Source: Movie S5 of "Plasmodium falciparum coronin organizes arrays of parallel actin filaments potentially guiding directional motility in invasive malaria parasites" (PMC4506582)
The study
The authors purify part of the malaria parasite's coronin and test in vitro how it interacts with actin filaments, using sedimentation, electron microscopy and fluorescence imaging. They also study where the protein is found in blood-stage parasites.

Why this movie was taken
It is a comparison experiment without coronin. Purified rabbit skeletal muscle actin, part of it labelled with Oregon Green, polymerises in a flow chamber with the purified actin-binding protein fimbrin (100 nM in the matching figure). There are no cells. Imaging is by TIRF microscopy, which shows fluorescence close to the glass; the grey signal is labelled actin. Actin filaments are polar and elongate mainly at their barbed ends. Single panel, with a printed clock from 0 s to 345 s, about 5 s per frame if evenly spaced (the methods state 15 s). A scale bar is drawn, but its length is not stated for the movie.

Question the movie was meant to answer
With fimbrin present, how do actin filaments grow, and how are they arranged and oriented relative to one another over time?

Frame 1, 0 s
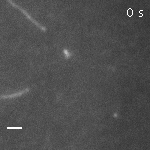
Purified muscle actin is assembling here without any cell. ATP-bound monomers add mainly at each filament's fast-growing barbed end, and the Oregon Green-labelled fraction makes the polymer visible once it lies close to the glass. The only partner is fimbrin, which in other work carries two actin-binding domains on one polypeptide and so holds neighbouring filaments in tight bundles, whose members can point the same way or opposite ways. The movie can test this because a growing tip reveals a filament's polarity: if two filaments align, the directions in which their tips advance show whether they are parallel or antiparallel.

Polymerisation is already past nucleation at clock zero. Two well-separated filaments reach into the field, one straight and one gently curved, each with one end in view; a single frame cannot say whether those are barbed ends, or whether each line is one filament or already a thin bundle. Between them sits a short, brighter body, perhaps a small actin cluster or a short filament, and farther off a fainter spot that could be a seed or an aggregate. The diffuse haze probably comes largely from unpolymerised labelled actin. No filaments visibly cross or run side by side, so fimbrin has few contacts to bridge yet.

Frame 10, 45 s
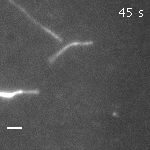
Fimbrin-linked bundling now seems to accompany elongation. The lower filament brightens strongly from its rear, leaving a dimmer, thinner leading segment. The edge of the bright stretch advances behind the tip in the same direction, at roughly similar speed. The simplest reading is that one or more filaments are growing alongside the first with barbed ends pointing the same way, a parallel arrangement probably held by fimbrin. Zippering, or a bundle sliding in from outside the field, could look alike.

The short central body proves to be a growing filament or small bundle rather than an inert cluster. Both its ends move outward, and it lengthens about twice as fast as the upper filament's advancing tip. One barbed end would hardly account for that, so two antiparallel filaments are plausible, although drift blurs where each end grows.

The upper filament, probably growing at its barbed end, nears this structure without clear contact. The distant spot has not elongated, which favours an aggregate.

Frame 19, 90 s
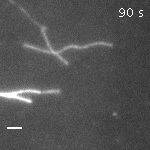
Fimbrin now seems to join filaments of separate origin as well as holding the lower bundle together. The upper filament elongates into the central structure at about 60 s, then keeps growing past it. Their contact persists while the free arms swing, and the central structure bends there until the two share a short aligned stretch. This suggests a crosslinked crossing beginning to zipper, although simple overlap near the glass is not excluded.

Both central arms lengthen away from that crossing, and the whole grows about twice as fast as the upper filament. This strengthens the antiparallel interpretation, with a barbed end at each extremity. A short spot on the right arm, about one and a half times as bright as its flanks at 50–70 s, could be where the two filaments overlap, though a small aggregate is possible.

The lower bundle opens into a fork whose two tips advance the same way at similar speed, supporting parallel polarity. Its bright edge still trails the dim leader, as expected for staggered barbed ends. With no branching protein present, the fork is probably incomplete bundling or splaying. The dim leader curls and straightens freely, probably because fewer filaments stiffen it.

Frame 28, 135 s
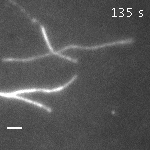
The polymer keeps elongating at its free ends while fimbrin probably bundles only some of it. Both central arms lengthen by similar amounts from the crossing, strengthening the case for two outward-facing barbed ends, since a pointed end grows far more slowly. The short brighter spot on the right arm, the only candidate overlap of antiparallel filaments, fades nearly to the level of its flanks.

Both lower prongs also lengthen at about that rate. The upper bundle's bright edge keeps a nearly constant distance behind its dim leader, favouring a second parallel barbed end over zippering. The fork's base hardly moves, so the prongs neither join nor split further.

A new bright stretch starts at the upper filament's kink at about 95 s. Its rear stays there while its front nears the crossing at about the pace of the free tips, suggesting another parallel filament. The length behind the kink stays dim, as expected of older, photobleached polymer. At 130 s that rear length parts from the bright side, whose short stub swings straight, and by 135 s a bright spot marks the rejoined place. This is probably a break followed by fresh growth, though brief lifting could look alike. The tip beyond the crossing advances less than half as fast as the others, for unknown reasons.

The crossing persists as arms pivot, but its aligned stretch has not spread, weakening my earlier zippering interpretation.

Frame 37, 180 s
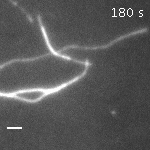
Fimbrin probably now rejoins the lower fork. Between 150 and 160 s the free lower prong swings onto its neighbour and aligns, both tips pointing the same way. The brighter shared stretch then lengthens forward, as expected for parallel barbed-end growth. The eye left behind stays open, probably because closing it would require costly bending.

On the upper filament, the bright spot just behind the kink lengthens toward the bright stretch and merges with it by about 155 s, its rear end staying put. A barbed end regrowing after the 130 s gap and recaptured along the front fragment would do this, as would a new filament starting there. The older bright stretch grows past the crossing toward the tip, strengthening the case for parallel filaments, with pointed ends at or just behind the kink rather than out of view.

At 170 s the bright side straightens at the same place, and by 175 s two separated ends face each other, suggesting a second break that releases bending stress. Photodamage may have helped, and a segment lifting from the glass is not excluded.

At about 175 s the upper tip also meets the flexible lower leader, a new contact that may be crosslinking or overlap.

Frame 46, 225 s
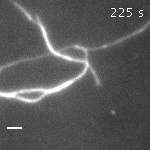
Fimbrin now appears to hold filaments together in both orientations. After meeting, the upper filament and the lower leader grow past one another, most simply by crossing, and the crossing stays put while their new ends swing, suggesting a crosslinked pivot. The leader's tip reaches the right central arm at about 205 s, then turns along it toward the older crossing, against that arm's outward growth. The aligned stretch is brighter by 225 s, giving the clearest antiparallel contact so far, although chance overlap near the glass remains possible.

At the kink, the rear fragment elongates from its broken end and rejoins the bright side at about 210 s, while the bright side's own broken end does not visibly grow back. Severing exposes one fresh barbed end and one pointed end, so this supports a real break and the inferred polarity. Farther back on the rear fragment, another bright stretch has appeared since about 175 s; its rear stays fixed while its front advances toward the break at the pace of free tips, suggesting one more parallel filament.

The lower eye stays open, but its free prong brightens from the base forward, probably as another filament grows along it.

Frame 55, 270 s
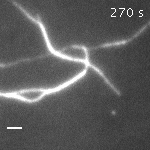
Fimbrin probably keeps gathering newly growing filaments onto existing ones, mostly in parallel. On the right central arm, a spot present at 225 s becomes a bright stretch. Its inner end stays fixed while its outer end advances the way that arm grows, so a filament appears to have started or landed beside it with the same polarity.

At about 260 s a gap opens just ahead of that stretch, and by 270 s it has closed. Breakage where a stiffer bundle meets a single filament, then barbed-end regrowth and recapture, would fit; brief lifting from the glass would too.

The upper filament's swinging arm nearly doubles in length, and its bright stretch now passes the junction and follows it outward. The lower bundle's bright edge also approaches the junction. At the old kink the join brightens while the broken stub still does not elongate, as expected of a pointed end.

The antiparallel contact has barely lengthened, so my earlier reading needs caution.

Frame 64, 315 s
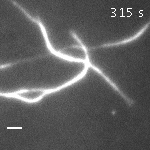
Growing barbed ends now test the suspected antiparallel contact, and fimbrin does not visibly reinforce it. Where the lower leader bent back along the right central arm, another tip emerges by 280 s and keeps lengthening straight across the arm. A trailing filament of the lower bundle, arriving behind its leader, would explain this. The older aligned stretch dims meanwhile, faster than photobleaching fades another doubled stretch on the same arm, so the leader may also have lifted from the glass, detached or broken; gradual peeling into the new prong is possible too. My earlier antiparallel reading is therefore weaker.

Parallel growth continues elsewhere. The bright stretch on the right central arm extends outward from a nearly fixed inner end, and the arm's sharp bend relaxes into a smooth curve, as expected if added, crosslinked filaments stiffen it. Beyond the site of the 260 s gap the arm becomes about half again as bright as the stretch behind it, as expected if the broken inner end regrew beside the outer fragment. The upper filament's bright edge also follows its leading tip beyond the junction. A bright segment advances along the upper side of the lower eye, yet the eye stays open. The junction remains in place.

At 315 s a bright stretch abruptly covers the outer part of the left central arm in view, probably a captured or settling filament whose growth direction is not yet shown.

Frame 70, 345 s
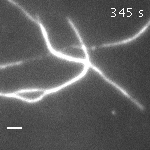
Fimbrin-linked filaments keep elongating, and the interval gives the best evidence yet for antiparallel bundling. A bright stretch on the left central arm advances steadily inward toward the old crossing, against that arm's earlier outward growth. Its pace resembles that of the free tips, as expected of a second barbed end growing along an oppositely directed filament. Its origin is out of view, so sliding or progressive settling onto the glass remains possible.

Parallel growth continues alongside it. On the arm beyond the junction, the bright edge follows the leading tip, and only the thin length ahead of it bends sharply, around 335–340 s, before straightening; the added filament probably stiffens the bundle. The new prong across the right central arm lengthens and brightens up to that arm. The upper side of the lower eye also fills forward without closing.

The junction stays fixed. Fimbrin thus probably accommodates both polarities here, though most resolved bundling is parallel.

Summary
Purified actin elongates from a few polymers into a linked network, while fimbrin probably turns crossings and side contacts into bundles. At 0 s two separate filaments or thin bundles and a short central body are visible. By 45 s the lower polymer brightens behind a dim leader. The central body grows from both ends, and the upper filament crosses it at about 60 s. A fork in the lower bundle rejoins at 150–160 s, leaving an eye that stays open. A second filament brightens the upper one from about 95 s. The upper filament apparently parts at its kink at 130 s, rejoins, and parts again at 170–175 s; its rear part then regrows and rejoins at about 210 s. The upper filament and lower leader meet near 175 s and grow past each other, and their junction persists to 345 s. Trailing bright edges follow leading tips at about the same pace, so bundles thicken while tips keep growing. Added filaments probably stiffen them: dim lengths swing and bend, whereas brighter stretches hold smoother shapes.

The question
The movie answers this partly. Filaments elongate persistently with fimbrin present, and form bundles plus fixed crossings at varied angles. Most resolved bundling looks parallel: bright edges follow leading tips on the lower bundle (45–135 s), the upper filament (95–345 s), its rear fragment (175–250 s) and the right central arm (225–345 s), and the fork's two tips align at 150–160 s. Antiparallel bundling is supported by the bright stretch that appears on the left central arm at 315 s and moves inward to 345 s. The earlier candidate, at 205–225 s, did not hold up. The paper's companion fimbrin movie shows a bright stretch growing back along a filament whose tip advances the other way, so antiparallel bundles do form in this system. Purified T-plastin, a related fimbrin, also bridges both orientations (PMC9478642). Polarity is inferred from tip movement and filament number from brightness, which photobleaching lowers in older lengths. In the paper's actin-alone movie filaments also cross and lie side by side, so crossings alone do not show fimbrin at work.

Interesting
1. New bright stretches begin beside existing filaments, with nearly fixed inner ends and the host's polarity (upper filament, about 95 and 135 s; its rear fragment, about 175 s; right central arm, about 225 s). Some may be breaks healed by growth: a gap precedes the 135 s stretch, and after the 260 s gap the right arm becomes brighter beyond it, as if a broken barbed end regrew beside its detached half. Fimbrin would then turn breakage into parallel bundling; capture of short filaments or local nucleation are alternatives. Confidence is moderate for added filaments, low for the mechanism. Two-colour actin, faster imaging, laser cutting and a fimbrin titration would test it.

2. The upper filament apparently parts twice at one place, at 130 s and 170–175 s, where a bundle meets a thinner, bent length, and after the second only one broken end regrows. Stiffness mismatch may concentrate stress; photodamage is an alternative. Confidence is moderate. Lower light doses, controlled bending and marked barbed ends would separate these.

3. The lower eye stays open from about 160 s to 345 s while filaments are added along both sides. Crosslinking may lock in an early bundling defect that thickening makes harder to close; glass attachment could also hold it. Confidence is high that it persists, low on why. Fimbrin washout and varied surface tethering would test it.

